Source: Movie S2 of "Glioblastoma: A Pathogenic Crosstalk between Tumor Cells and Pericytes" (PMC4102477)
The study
The authors put human glioblastoma cells in contact with mouse brain tissue, or with isolated mouse brain pericytes (contractile cells on the outer wall of small vessels), and use live imaging to study how tumour cells interact with pericytes and existing blood vessels.

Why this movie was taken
It follows tumour cells next to pericytes labelled in place. Red is MiniRuby dextran, loaded into U373 human glioblastoma cells. Green is Fluoro-Emerald dextran, put into the mouse brain beforehand to label a subset of pericytes. Grey is ink filling the blood vessels. The text implies a live brain slice, but the caption does not say so. No inhibitor treatment is mentioned. Single panel, a 3D reconstruction over time from confocal stacks. The caption gives 6 min between time points and 1 h 30 min in total; the file's 22 frames do not match this exactly. No clock or scale bar is visible in the frames supplied. White and green arrows were added by the authors.

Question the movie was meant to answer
What happens over time to the red and green labels, and to the nearby vessels, where tumour cells lie close to labelled pericytes?

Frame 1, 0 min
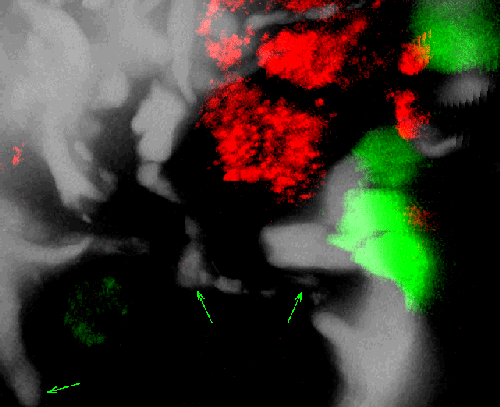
Pericytes sit on the outer wall of small brain vessels, where in healthy tissue they support the endothelium and can narrow the lumen by actomyosin contraction. Glioblastoma cells often travel along such vessels and co-opt them. Here U373 cells meet pericytes still in place, and each population carries its own dextran. Dextran does not cross intact membranes freely, so MiniRuby appearing with Fluoro-Emerald in one cell would suggest fusion, transfer through contact, or uptake of debris. Ink marks only the filled lumen, so it can report changes in vessel calibre but not flow.

At the start, the U373 cells form large granular masses between vessels, the patchy MiniRuby perhaps reflecting dextran held in vesicles. Strongly labelled pericytes clasp a curved vessel nearby, and smaller MiniRuby bodies, probably tumour cell parts or processes, already abut two Fluoro-Emerald regions. The signals mix at the upper contact and in a small patch on the brightest pericyte's flank; in a projected volume this could be overlap in depth rather than shared cytoplasm. One faint Fluoro-Emerald cell lies apart from the tumour. Some vessels are broad and evenly filled, while a thin one between them is broken into segments, through constriction, incomplete filling or leaving the imaged volume. One frame cannot show which.

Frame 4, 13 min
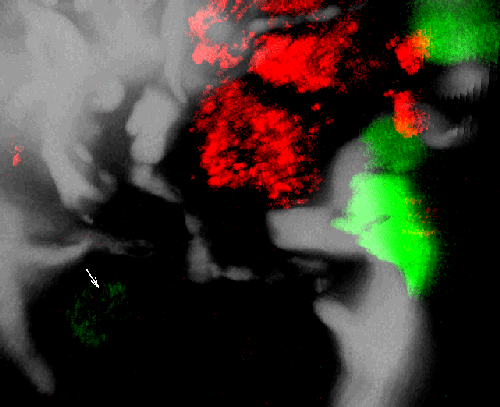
The vessel with its pericytes and the U373 mass slide past one another, mostly as one tissue volume slowly turning would make them do. The curved vessel and its attached pericytes shift up toward the tumour while the mass's lower part moves a smaller way in the opposite direction, nearly closing the gap to the vessel's side branch; upstream vessels hardly move. Structures at different depths sliding in opposite directions fit rotation of the tissue or of the rendered view. Traction by tumour cells or contracting pericytes could add to it, but the frames do not require either. The ink-filled lumens keep about the same calibre, so constriction is not evident.

The dim pericyte now overlaps the lower MiniRuby body, where the labels mix. On the brightest pericyte, the flank patch has broken into scattered double-labelled spots reaching further over the cell, which fits contact-dependent transfer or thin tumour processes, though overlap in depth remains possible. The authors' white arrow marks the isolated pericyte, probably for MiniRuby entry, but its few specks barely exceed background.

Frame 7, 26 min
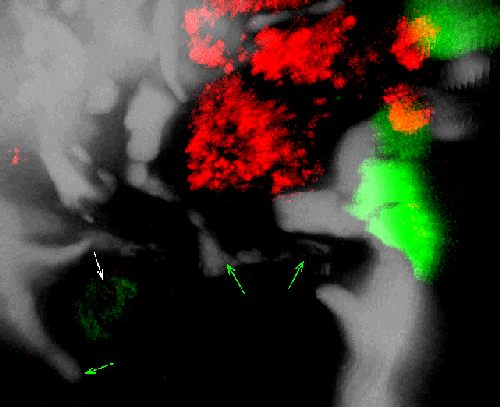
Overlap between tumour and pericyte labels is growing at both established contacts. Beside the dim pericyte, the elongated MiniRuby body has rounded up and enlarged, and about 70% of it now coincides with Fluoro-Emerald; at the upper contact the mixed zone has about doubled since 13 min. Progressive fusion or cytoplasmic exchange would do this, but so could a tumour process sliding over the pericyte, or a change in how the cells overlap in depth. The brightest pericyte does the opposite: its double-labelled spots peak near 17 min and fall to about a third of that by 26 min, so that overlap does not behave like stable transfer. In the isolated pericyte, a few more MiniRuby specks now stand out above the background, which is suggestive but still weak.

Vessels near and far keep shifting together in the way a slow rotation of the tissue or the view would move them. The tip of the far vessel, however, swings toward the tumour side more than that predicts, so local pulling, perhaps by pericytes, remains possible. The authors' green arrows mark this tip and the thin segmented vessel, which shifts and deforms. The side branch, which MiniRuby now touches, keeps its calibre.

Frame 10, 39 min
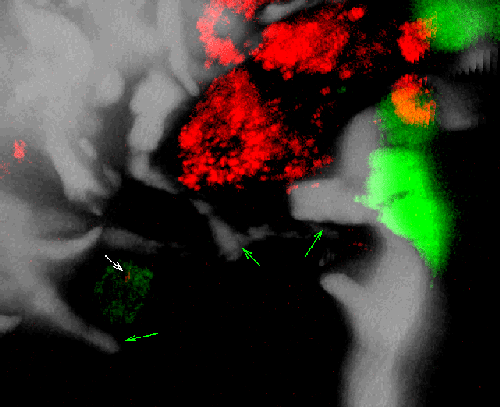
The isolated pericyte now gives its clearest sign of taking up tumour label: the specks at its upper edge gather by 34 min into one small MiniRuby spot that persists at 39 min and moves with the cell. With no labelled tumour mass touching it, a transferred vesicle, a thin unseen process or engulfed debris could all explain this. The nearby vessel tip keeps swinging, moving farther than the pericyte and narrowing the gap between them. Pericyte pulling could do this, but so could tilt, since the thin segmented vessel shifts the same way.

On the dim pericyte, the double-labelled patch has reshaped into a crescent, as if a tumour process were curling around it; uniform cytoplasmic mixing would look more diffuse. Overlap has shrunk at the upper contact and nearly vanished from the brightest pericyte, so the earlier gains there were probably reversible contact or overlap in depth, not stable transfer.

MiniRuby also shows up elsewhere. A few specks appear from 34 min in the crook between the curved vessel's side branch and its lower stump, and a small patch among the broad upstream vessels triples in area between 34 and 39 min. U373 cells could be moving along these walls, but tissue turning into view would do the same. MiniRuby granules in the main mass spread toward the side branch, whose calibre holds.

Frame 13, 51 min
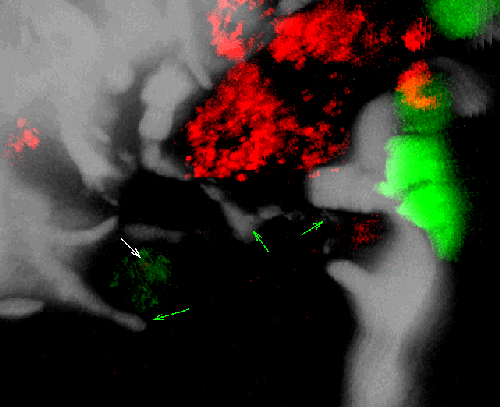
Tumour material is building up in the crook between the curved vessel's side branch and its lower stump, where earlier there were only a few specks, and in the patch among the upstream vessels. In the crook a handful of MiniRuby specks at 43 min becomes a faint granular patch beside the vessel wall by 51 min. The upstream patch doubles and resolves into several granular clumps. U373 cells or processes extending along vessels could do this, but so could tilt bringing deeper cell parts into view, and growth at two separate places at once favours tilt. No Fluoro-Emerald coincides with either.

In the isolated pericyte, the MiniRuby spot I called its clearest sign of uptake fades after 43 min to fainter specks, still above background, so stable transfer is less supported; dispersal, bleaching or a shift in depth could explain the loss. The dim pericyte keeps its double-labelled crescent, now thinner, still resembling a wrapping tumour process. At the upper contact the two labels have separated.

The vessel tip now nearly reaches the isolated pericyte, but a neighbouring vessel away from it slides similarly, favouring tilt over pericyte pulling. The side branch's calibre still holds.

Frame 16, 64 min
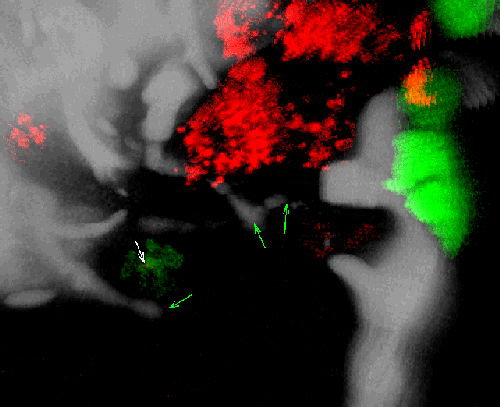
The isolated pericyte's MiniRuby spot returns, strongest at 56 to 60 min and weaker but still above background at 64 min, so tumour label has been seen in this cell in two separate spells. Its Fluoro-Emerald brightens too, so part of the gain could be the cell coming into better view. The pericyte and vessel tip move together, as tilt would predict.

The U373 mass meanwhile pushes granules out along its lower edge. At 60 min the authors' white arrow marks one small MiniRuby granule just beyond that edge, on the side facing the pericyte, and by 64 min a larger clump sits at the thin vessel's near end. This could be a protrusion starting along the vessel, or granules sliding into view. In the crook, MiniRuby spreads thinly toward the lower stump, and the upstream patch goes on enlarging.

Between the tumour mass and the side branch, the thin vessel's far segments fade almost to background, leaving a short stub and a few faint beads past the bend, and the authors' green arrow moves back to mark the break. Local constriction could empty so narrow a lumen, but no labelled pericyte sits there, so ink thinning or tilt out of the imaged volume is as likely. The side branch shows no narrowing.

On the dim pericyte, nearly all the adjoining MiniRuby overlaps Fluoro-Emerald, in a compact patch rather than a crescent, which weakens the wrapping idea without proving transfer.

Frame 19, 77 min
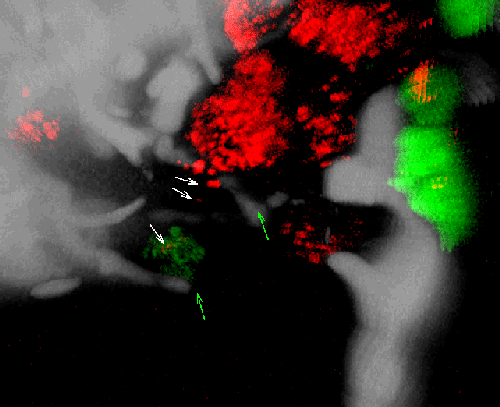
The U373 mass now seems to extend material toward the isolated pericyte. A compact MiniRuby granule at its lower edge, which had sat against the thin vessel's near end, is clear of the bulk by 73 min, and a fainter speck appears beyond it, in the direction of the pericyte. The authors' white arrows mark both. They could be vesicles in a process too thin to see, or shed fragments, but no continuous bridge is visible. Meanwhile the pericyte's single spot, faint at 69 min, becomes a short string of specks with more than twice the MiniRuby area by 77 min, strengthening the case for uptake, though not uniform mixing as whole-cell fusion might give.

In the crook, the tumour granules brighten and crowd against the lower stump. Double-labelled spots return on the brightest pericyte, while the dim pericyte's patch thins. The upper MiniRuby body, already parted from its pericyte, shrinks almost to nothing. Both fading bodies break into evenly spaced slivers like the stepped vessel edges nearby, so they are probably leaving the imaged depth, and their loss need not mean that contact ended.

The isolated pericyte and vessel tip shift together, mostly between 69 and 73 min, with neighbouring vessels, so tilt remains likely. A faint segment persists past the thin vessel's stub. The side branch holds its calibre.

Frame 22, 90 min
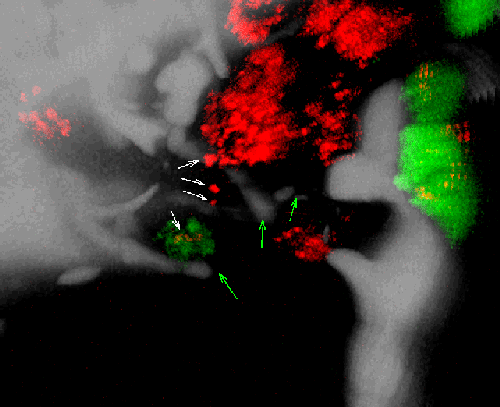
The U373 mass now has a line of MiniRuby granules leading from its lower edge toward the isolated pericyte, the movie's best evidence for a tumour process reaching out to that cell. The detached granule stretches toward the pericyte at 81 min and rounds up again; the faint speck beyond it, nearly lost at 81 min, returns at 86 min and brightens by 90. Vesicles in a very thin protrusion would fit. However, the granule scarcely moves while the mass recedes from it and the pericyte approaches, so travel along a process is not shown, and a gap of about a quarter of the pericyte's width still separates the last speck from the cell. The pericyte's own MiniRuby holds steady until 86 min, then grows by about half into one connected string across its middle by 90, supporting limited uptake, still not whole-cell mixing.

Double-labelled spots spread over the brightest pericyte while the dim one's patch breaks into thin, evenly spaced streaks. That spacing comes from the optical sections, so cells entering and leaving the imaged depth probably explain both changes better than altered contact. In the crook, scattered tumour granules condense against the lower stump.

The vessel tip and pericyte again move with an unattached neighbouring vessel, favouring tilt over pulling. The thin vessel's faint far segment remains and the side branch does not narrow, so constriction is not shown.

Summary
Pericytes grip the outer wall of small brain vessels, which glioblastoma cells can use as tracks; here each population carries its own dextran, so double label may report transfer, fusion or overlap in depth. At 0 min, U373 cells formed granular masses, and smaller MiniRuby bodies already abutted two Fluoro-Emerald regions. Overlap at both contacts grew by 26 min, then diverged: the upper contact separated by 51 min and its MiniRuby body had almost gone by 77 min, while the dim pericyte's patch became a crescent by 39 min, compacted by 64 min and broke into evenly spaced streaks by 90 min. The brightest pericyte's double-labelled spots peaked at 17 min, vanished by about 39 min and returned from 69 min. The isolated pericyte showed MiniRuby specks above background by 26 min, a spot at 34 to 43 min that faded, a second at 56 to 60 min, and a connected string by 90 min. A MiniRuby granule lay just off the tumour's lower edge at 60 min, and granules stood between the mass and this pericyte from 73 min. Other tumour material appeared in the vessel crook from 34 min and condensed by 90 min, and a patch among the upstream vessels grew more than tenfold in area between 34 and 73 min. Vessels shifted throughout, largely as tissue or view rotation would predict; the side branch kept its calibre to within about 10%.

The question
The movie answers partly. MiniRuby increasingly coincides with the isolated pericyte's Fluoro-Emerald (26, 34 to 43, 56 to 60 and 90 min). Between 26 and 90 min its MiniRuby signal rises nearly five-fold while its Fluoro-Emerald about doubles, so brighter viewing of the cell alone does not easily explain the gain. Granules line up from the tumour toward the pericyte at 90 min but stop short of it. This supports limited uptake, possibly through a thin process, but no continuous bridge appears and the label stays punctate, so whole-cell fusion is not shown. At the other contacts overlap rises and falls, and cells moving through the imaged depth could explain much of it. The vessel tip marked by the authors swings somewhat farther toward the tumour side than the shared motion predicts, and the thin vessel bends and fades, but unattached neighbours move too, so pericyte pulling is unproven. Constriction is not evident, although a change as small as the 8% capillary narrowing reported when pericytes are optically stimulated in living mice (PMC7201096) could be missed here.

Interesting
1. MiniRuby stays in discrete specks inside the isolated pericyte's outline. The pericyte may receive vesicles or engulf fragments, since shared cytoplasm should mix more evenly, unless the dextran is already vesicle-bound. Confidence is moderate to low. Single optical sections with membrane and lysosome markers, plus a free cytosolic tumour protein, would separate these routes.

2. Tumour material builds up in two places without Fluoro-Emerald: the crook against the lower stump (34 to 90 min) and among the upstream vessels (34 to 73 min). U373 processes may favour bare wall or branch points, or unlabelled pericytes may sit there, since only a subset was loaded. Confidence is low because MiniRuby bodies elsewhere fade in the same period, as expected if the tissue tilts through the imaged volume. Drift-corrected volumes and pericyte immunostaining afterwards would test this.

3. The isolated pericyte's outline loses over a quarter of its area by 90 min, flattening along one axis while its Fluoro-Emerald brightens, as the vessel tip comes alongside. It could be contracting or responding to contact, but a flat cell turning edge-on would look the same. Confidence is low. Measuring its volume in 3D, with and without myosin inhibition and without tumour cells, would decide.

